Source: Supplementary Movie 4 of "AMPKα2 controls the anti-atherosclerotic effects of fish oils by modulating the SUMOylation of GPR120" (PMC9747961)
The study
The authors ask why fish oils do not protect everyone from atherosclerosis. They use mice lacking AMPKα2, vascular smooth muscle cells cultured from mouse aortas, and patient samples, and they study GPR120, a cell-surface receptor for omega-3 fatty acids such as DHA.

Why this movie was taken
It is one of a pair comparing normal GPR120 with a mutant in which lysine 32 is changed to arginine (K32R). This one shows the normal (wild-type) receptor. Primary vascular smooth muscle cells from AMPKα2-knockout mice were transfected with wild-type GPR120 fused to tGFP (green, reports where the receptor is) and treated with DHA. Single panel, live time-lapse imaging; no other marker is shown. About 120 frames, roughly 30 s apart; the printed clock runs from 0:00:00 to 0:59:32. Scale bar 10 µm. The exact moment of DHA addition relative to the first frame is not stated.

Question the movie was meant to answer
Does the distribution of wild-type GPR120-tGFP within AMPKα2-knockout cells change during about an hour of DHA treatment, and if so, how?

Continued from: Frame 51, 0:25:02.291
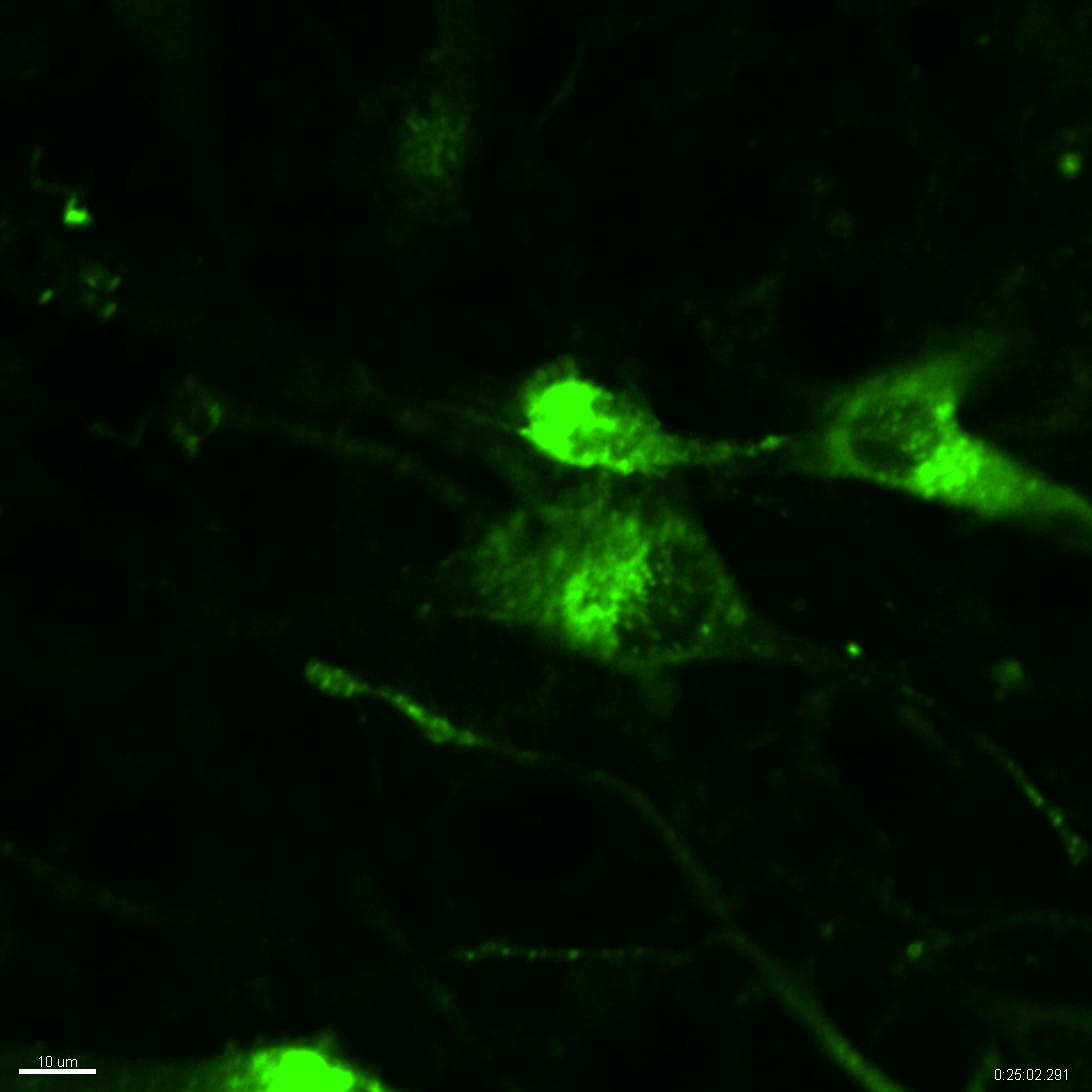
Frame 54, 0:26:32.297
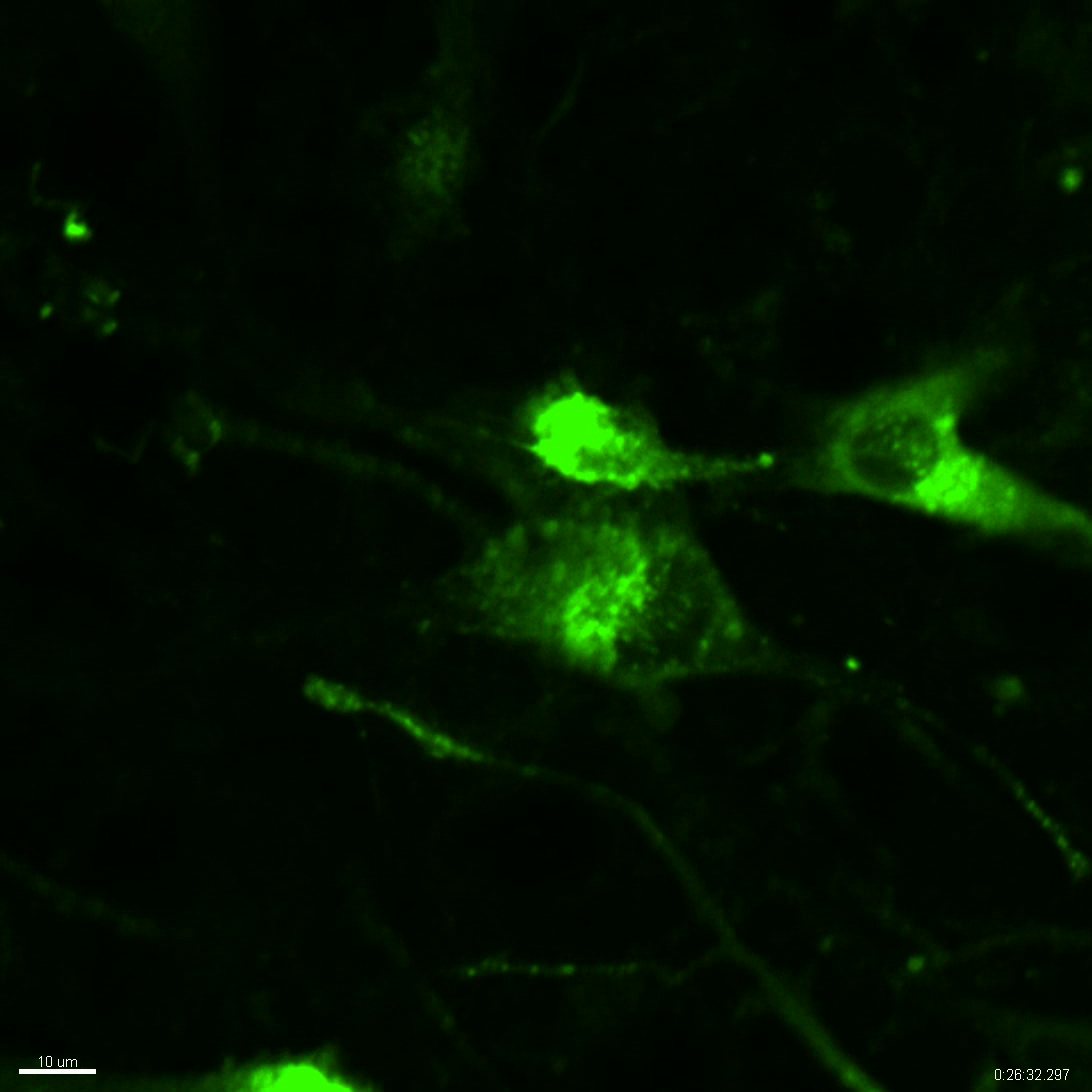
The elongated cell keeps contracting from both ends, and its front process now ends in a free-looking tip. Relative to its neighbours, the receptor-packed rear advances about 1 µm in 90 s, while the bead at the front draws back slightly less, in small steps rather than a snap. The bead also rounds into a compact knob, with a gap between it and the right-hand cell, which holds its position. This supports the earlier idea that the front attachment was giving way. Slow withdrawal with a rounding tip fits actomyosin shortening after adhesion loss, perhaps slowed by remaining contacts; dim membrane could still bridge the gap.

GPR120-tGFP stays concentrated in the cap and its lobes over the nucleus, with no further clear spread. The central cell's puncta look more separate around its cluster, but a small focus change could explain that. In the right-hand cell's arm, a receptor punctum moves 2 to 3 µm inward and then almost stops near the store, in keeping with traffic toward the nucleus. Neither neighbour gains a surface rim or loses its juxtanuclear store.

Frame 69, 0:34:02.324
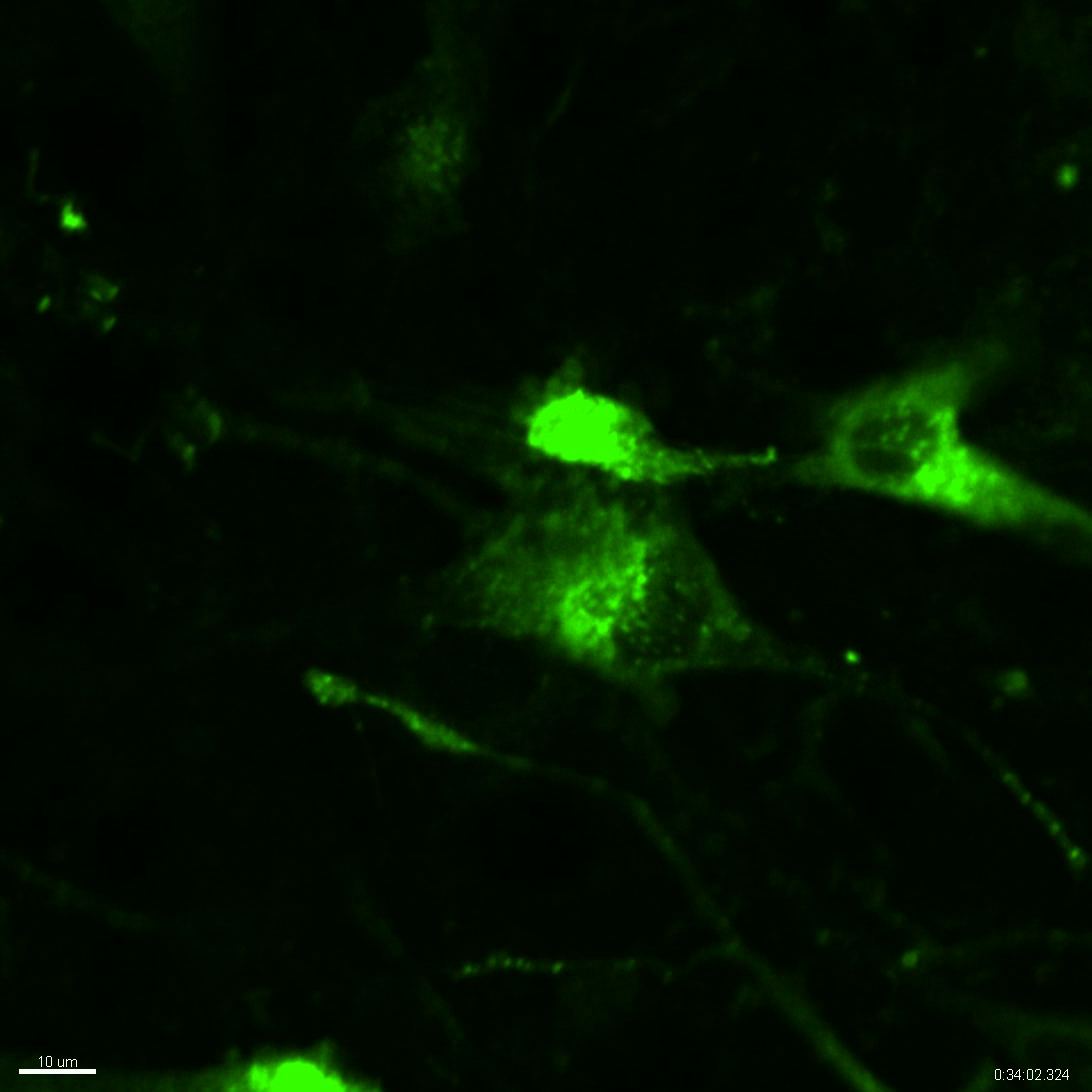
The elongated cell stops shortening and turns round, while its surface keeps blebbing. Relative to its neighbours, the receptor-packed rear creeps forward about 1 µm until about 29.5 minutes, then gives back slightly more by 34, so contraction has passed its peak. The front knob stops drawing back, advances about 1 µm and thins into a small hook, so residual adhesion or renewed protrusion probably holds the tip. Pale, rounded lobes enlarge along the outer margin, as expected where pressurised cytoplasm pushes membrane off a contracted cortex. They carry little GPR120-tGFP compared with the saturated cap, so the dense receptor stores mostly stay behind. The cap itself widens over the nucleus toward the front process, probably cytoplasm settling in a rounder cell.

In the central cell, outlying puncta blend into haze while fine spots sharpen over the nucleus, and spots also persist over the right-hand nucleus. A focus shift could explain both. Their juxtanuclear stores remain, without surface rims, so receptor that consolidated inward earlier shows no sign of returning outward.

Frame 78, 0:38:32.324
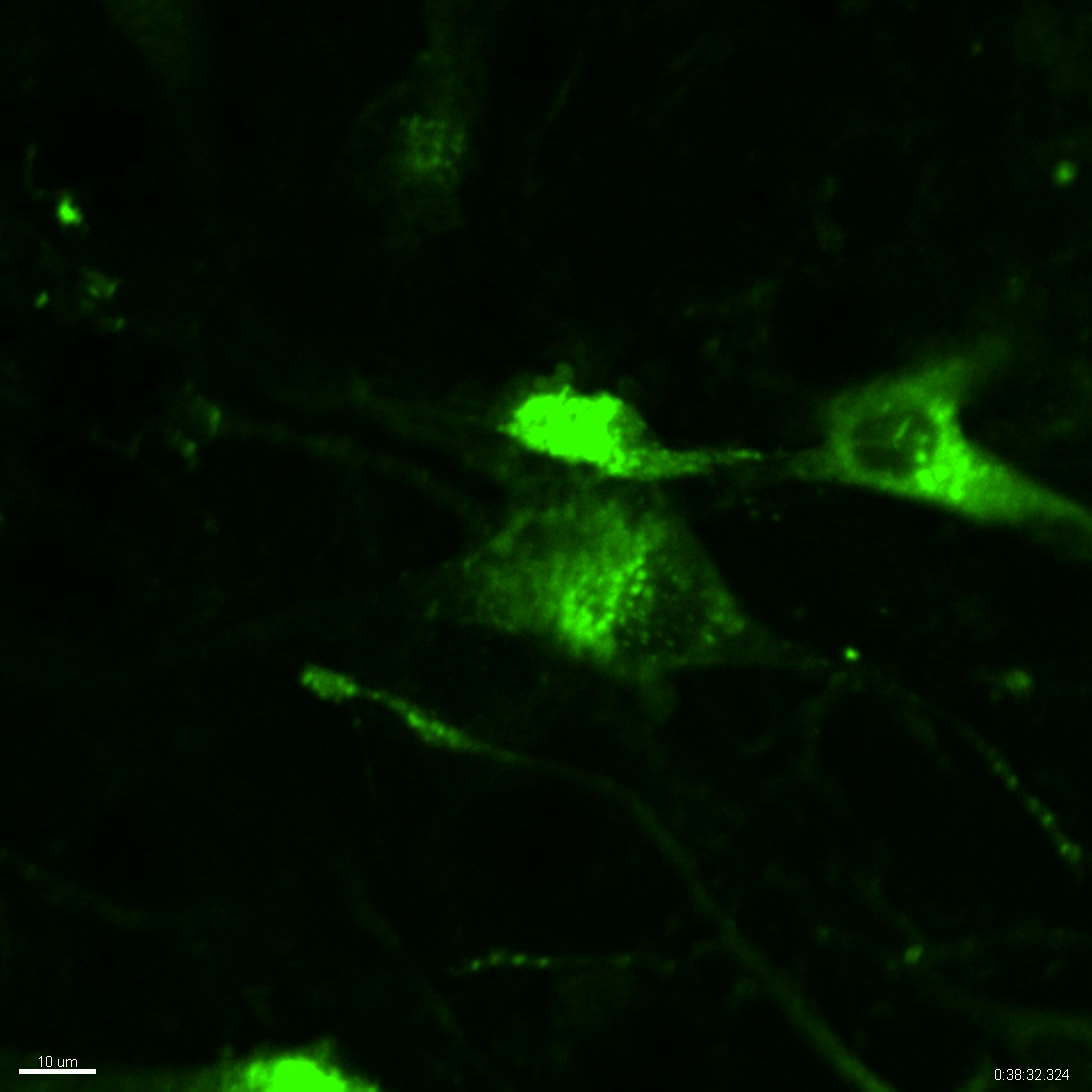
The rounded cell continues its slight reversal: its receptor-packed cap moves about 2 to 3 µm back toward its former tail, more than half of it by 37 minutes, and its rear becomes pointed. The front process also withdraws about 2 µm and loses its hook, so its grip has probably weakened again. Rear tethers may be pulling the body back, or the cap may be relaxing and spreading. Blebs persist without obvious growth, and the saturated GPR120-tGFP still moves with the cap.

In the central cell, larger, brighter receptor puncta gradually stand out along the nucleus. The right-hand cell's store also resolves into rounded clumps, while two neighbouring spots over its nucleus join into a short rod. This could be an early shared change, perhaps endosomes or lysosomes enlarging, fusing or tubulating. However, the puncta line up in suspiciously regular rows, so focus or scan vibration could contribute. No surface rim forms, and the stores remain juxtanuclear.

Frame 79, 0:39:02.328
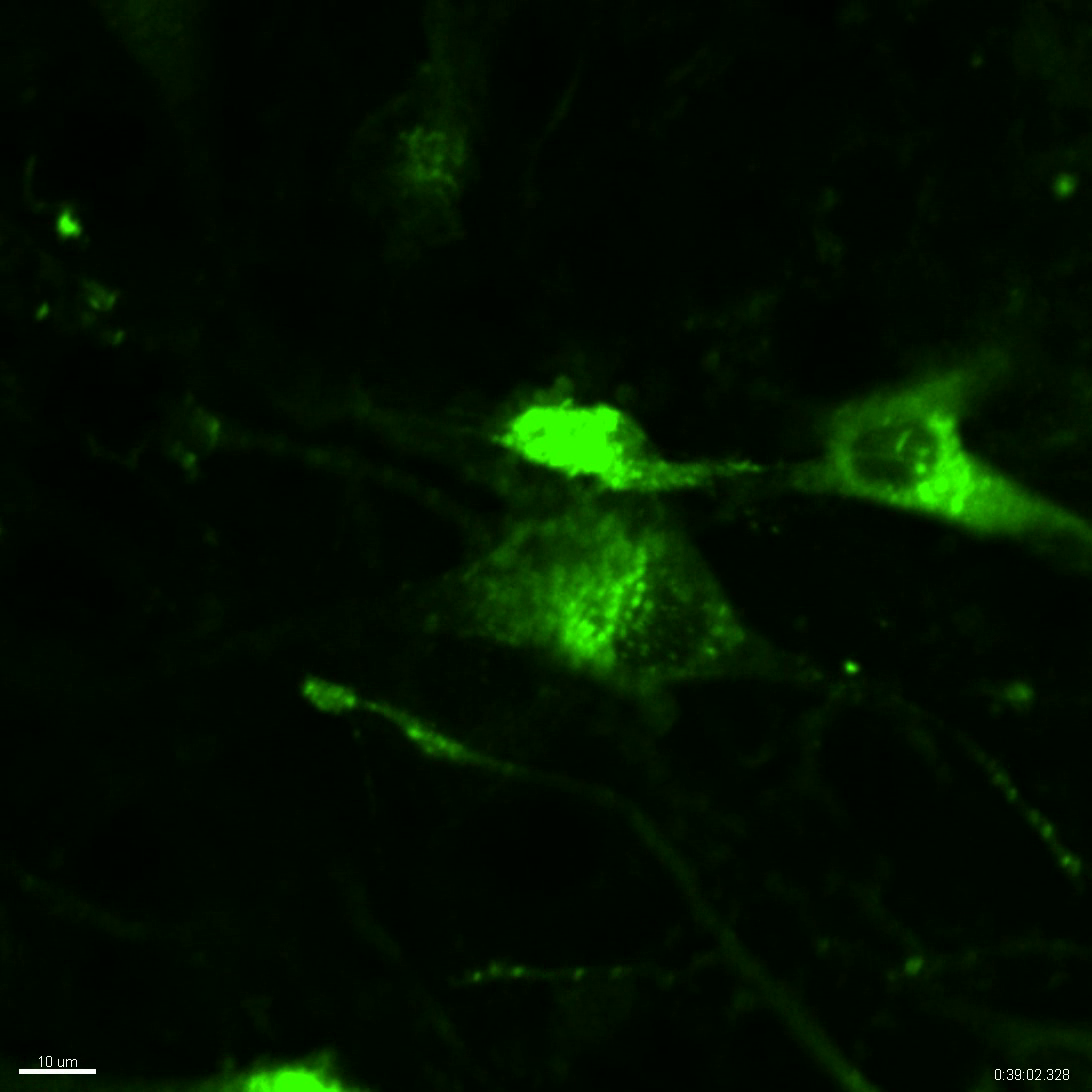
The cells largely hold their shape and receptor distribution over this half minute; the whole field shifts together by about 1.5 µm, which is movement of the dish or stage. Relative to its neighbours, the rear of the rounded cell's GPR120-tGFP cap creeps about 0.5 µm farther toward the former tail, so the slight reversal goes on, while the front process barely moves and the blebs persist.

The central cell keeps a row of receptor puncta along the nuclear margin, and the right-hand cell keeps its rounded clumps and the short rod over its nucleus. Their persistence through the shift makes them more likely real compartments than scan artefacts, probably endosomes or lysosomes crowded against the nucleus; the rod could be a membrane tubule or a nuclear-envelope fold. In the faint distant cell, however, the regular dots become a mesh, so vibration or focus still affects fine texture. Nothing here tests whether puncta are enlarging, and no surface rim appears.

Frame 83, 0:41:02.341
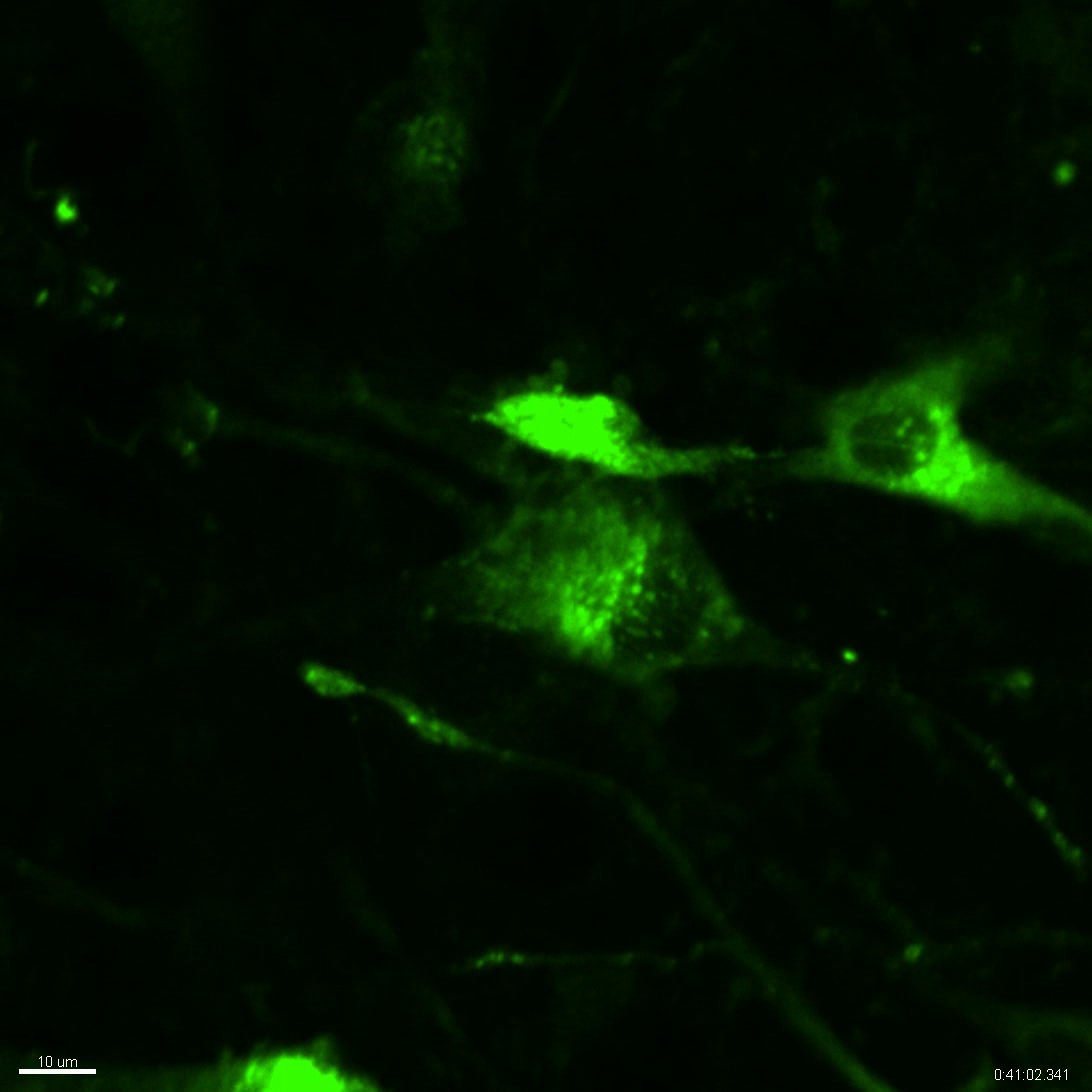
The rounded cell goes on reversing slightly, now by stretching more than by moving as a whole. Relative to its neighbours, the rear of its GPR120-tGFP cap extends about 1.5 to 2 µm toward the former tail, most of it in the first minute, while the cap's opposite shoulder and the front process hardly move. The cap therefore tapers into a spindle. Contractile tension is probably easing, letting the cell respread along retraction fibres still anchored at the rear; elastic pull from those fibres is an alternative. The blebs persist, so cortical stress has not fully resolved, and receptor is again carried by the shape change.

In the right-hand cell, the rod over the nucleus resolves into two close spots within half a minute, closes into a rod again, then separates once more. A pair of touching vesicles, or a tubule with swellings, fits this better than a stable nuclear-envelope fold, although small focus changes could make the same flicker. The central cell keeps its row of puncta along the nucleus without clear enlargement or outward spread, and no surface rim forms.

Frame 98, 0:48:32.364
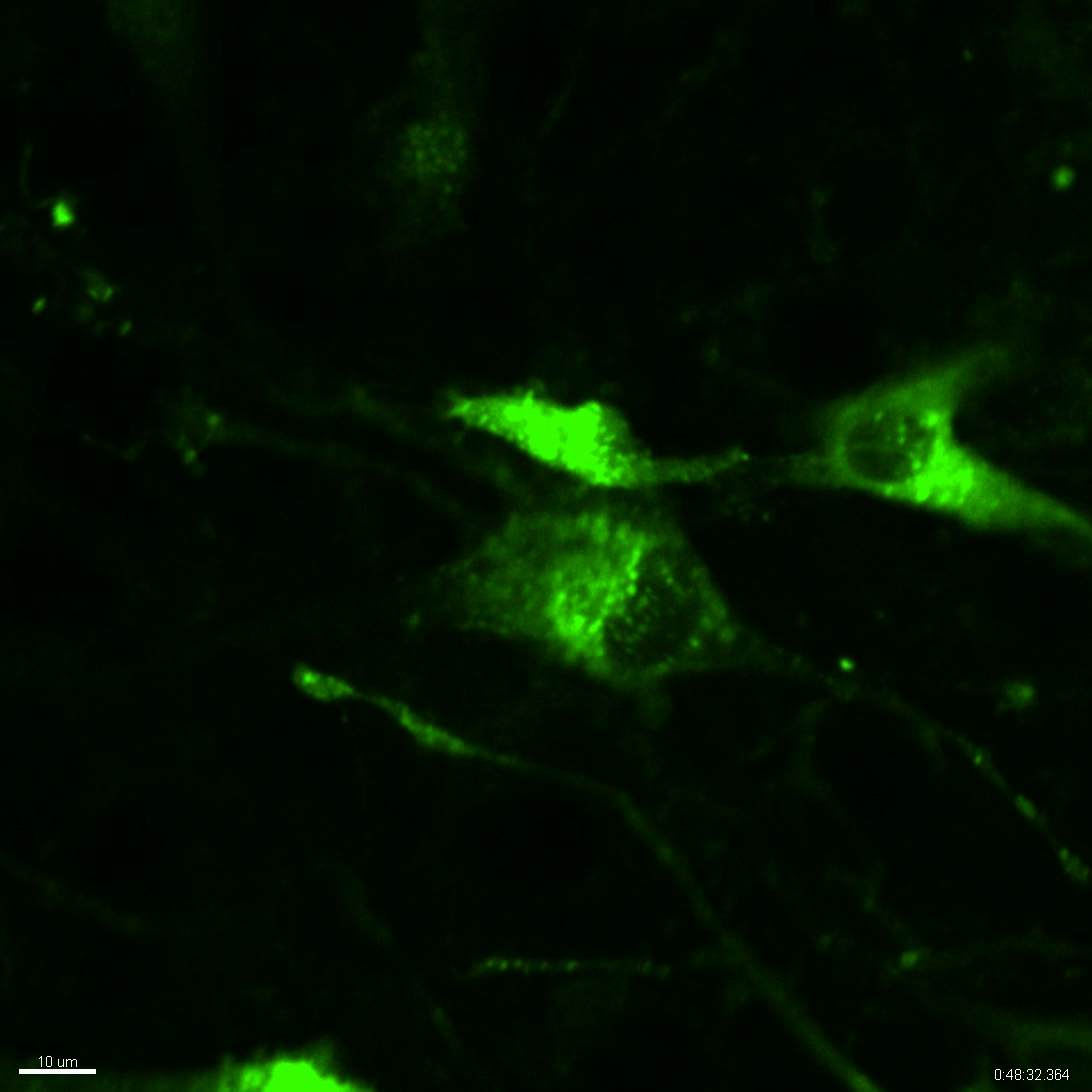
The contracted cell is respreading toward its former tail and settling its surface. Relative to its neighbours, the rear tip extends by about 3 to 3.5 µm in seven and a half minutes, faster in the first three and then slowing, while the front process keeps its position. The cap lengthens into a tapered, spiky-ended wedge, and the pale blebs on its outer margin mostly shrink. Falling cortical tension with renewed protrusion along old retraction fibres would explain both changes, and blebs retracting argues against a cell simply dying.

The saturated GPR120-tGFP area shrinks, and grains become visible in the extending rear, probably vesicles spreading out with thinning cytoplasm rather than newly sorted receptor; bleaching could add to the dimming.

In the central cell, the row of puncta along the nucleus merges into a nearly continuous line and the spots over the nucleus stay small, which weakens the earlier suggestion of enlarging endosomes. The right-hand cell's paired spots persist over its nucleus as a short row that turns upright, so this is a lasting compartment. Its store stays juxtanuclear, and no surface rim forms.

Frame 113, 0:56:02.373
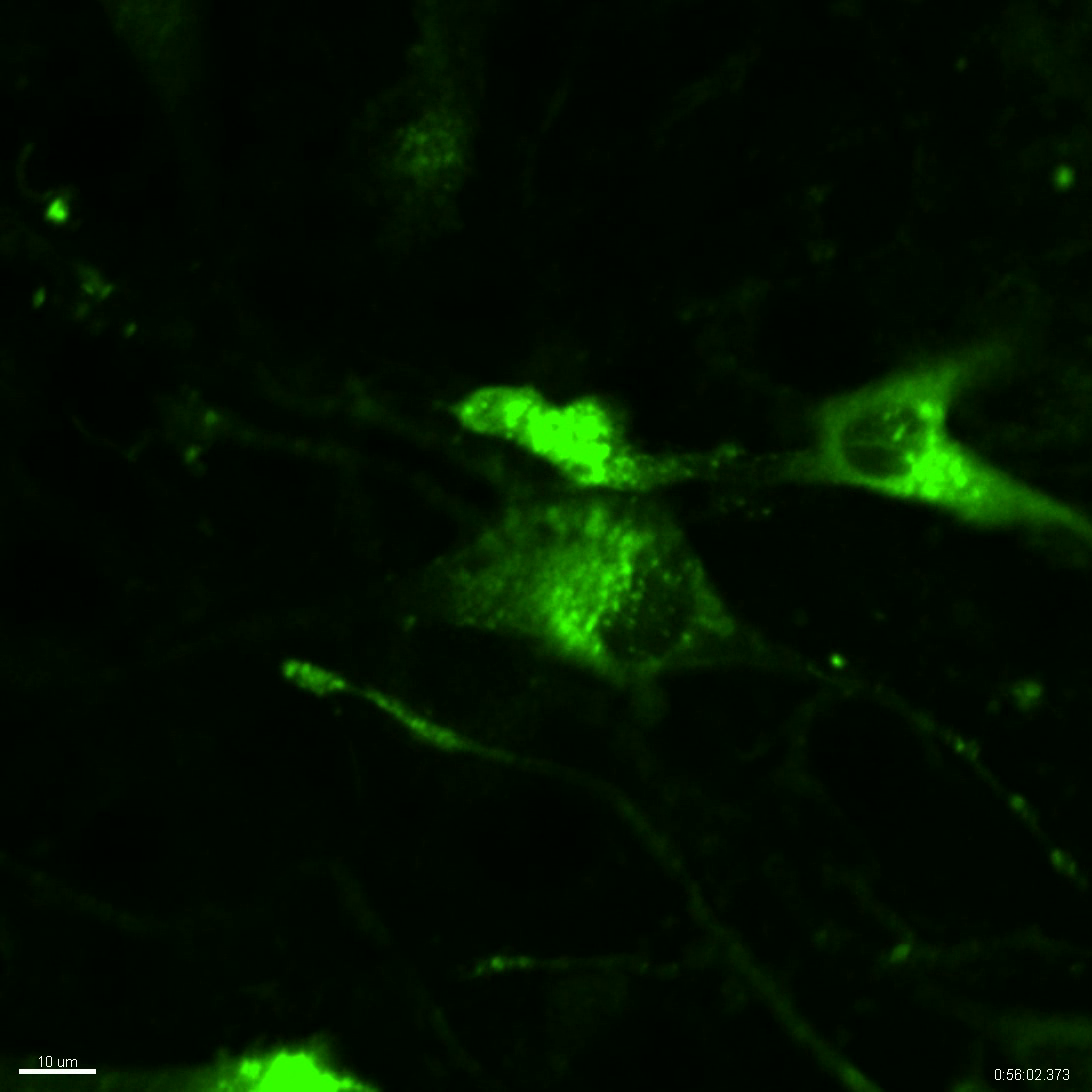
The contracted cell stops respreading at its rear. Relative to its neighbours, the spiky rear tip draws back about 1.5 µm and, from roughly 52 to 55 minutes, rounds into a lobe with a dimmer, grainy interior. Rear tethers have probably let go, or the membrane is swelling there, so the rear extension was temporary. Meanwhile the front process loses about a quarter of its signal, and separate GPR120-tGFP puncta stand out along it where the receptor had been denser. Thinning cytoplasm with vesicles left visible fits this better than directed receptor export. The gap beyond its knob does not fill: the faint band there is mostly the right-hand cell's own edge and was present earlier.

In the right-hand cell, the paired spots over the nucleus close up again into a short, bright rod, perhaps clustered endosomes or a tubule, but the central cell's puncta show no matching enlargement. Both keep juxtanuclear stores without surface rims, so no renewed redistribution shared by the two is evident.

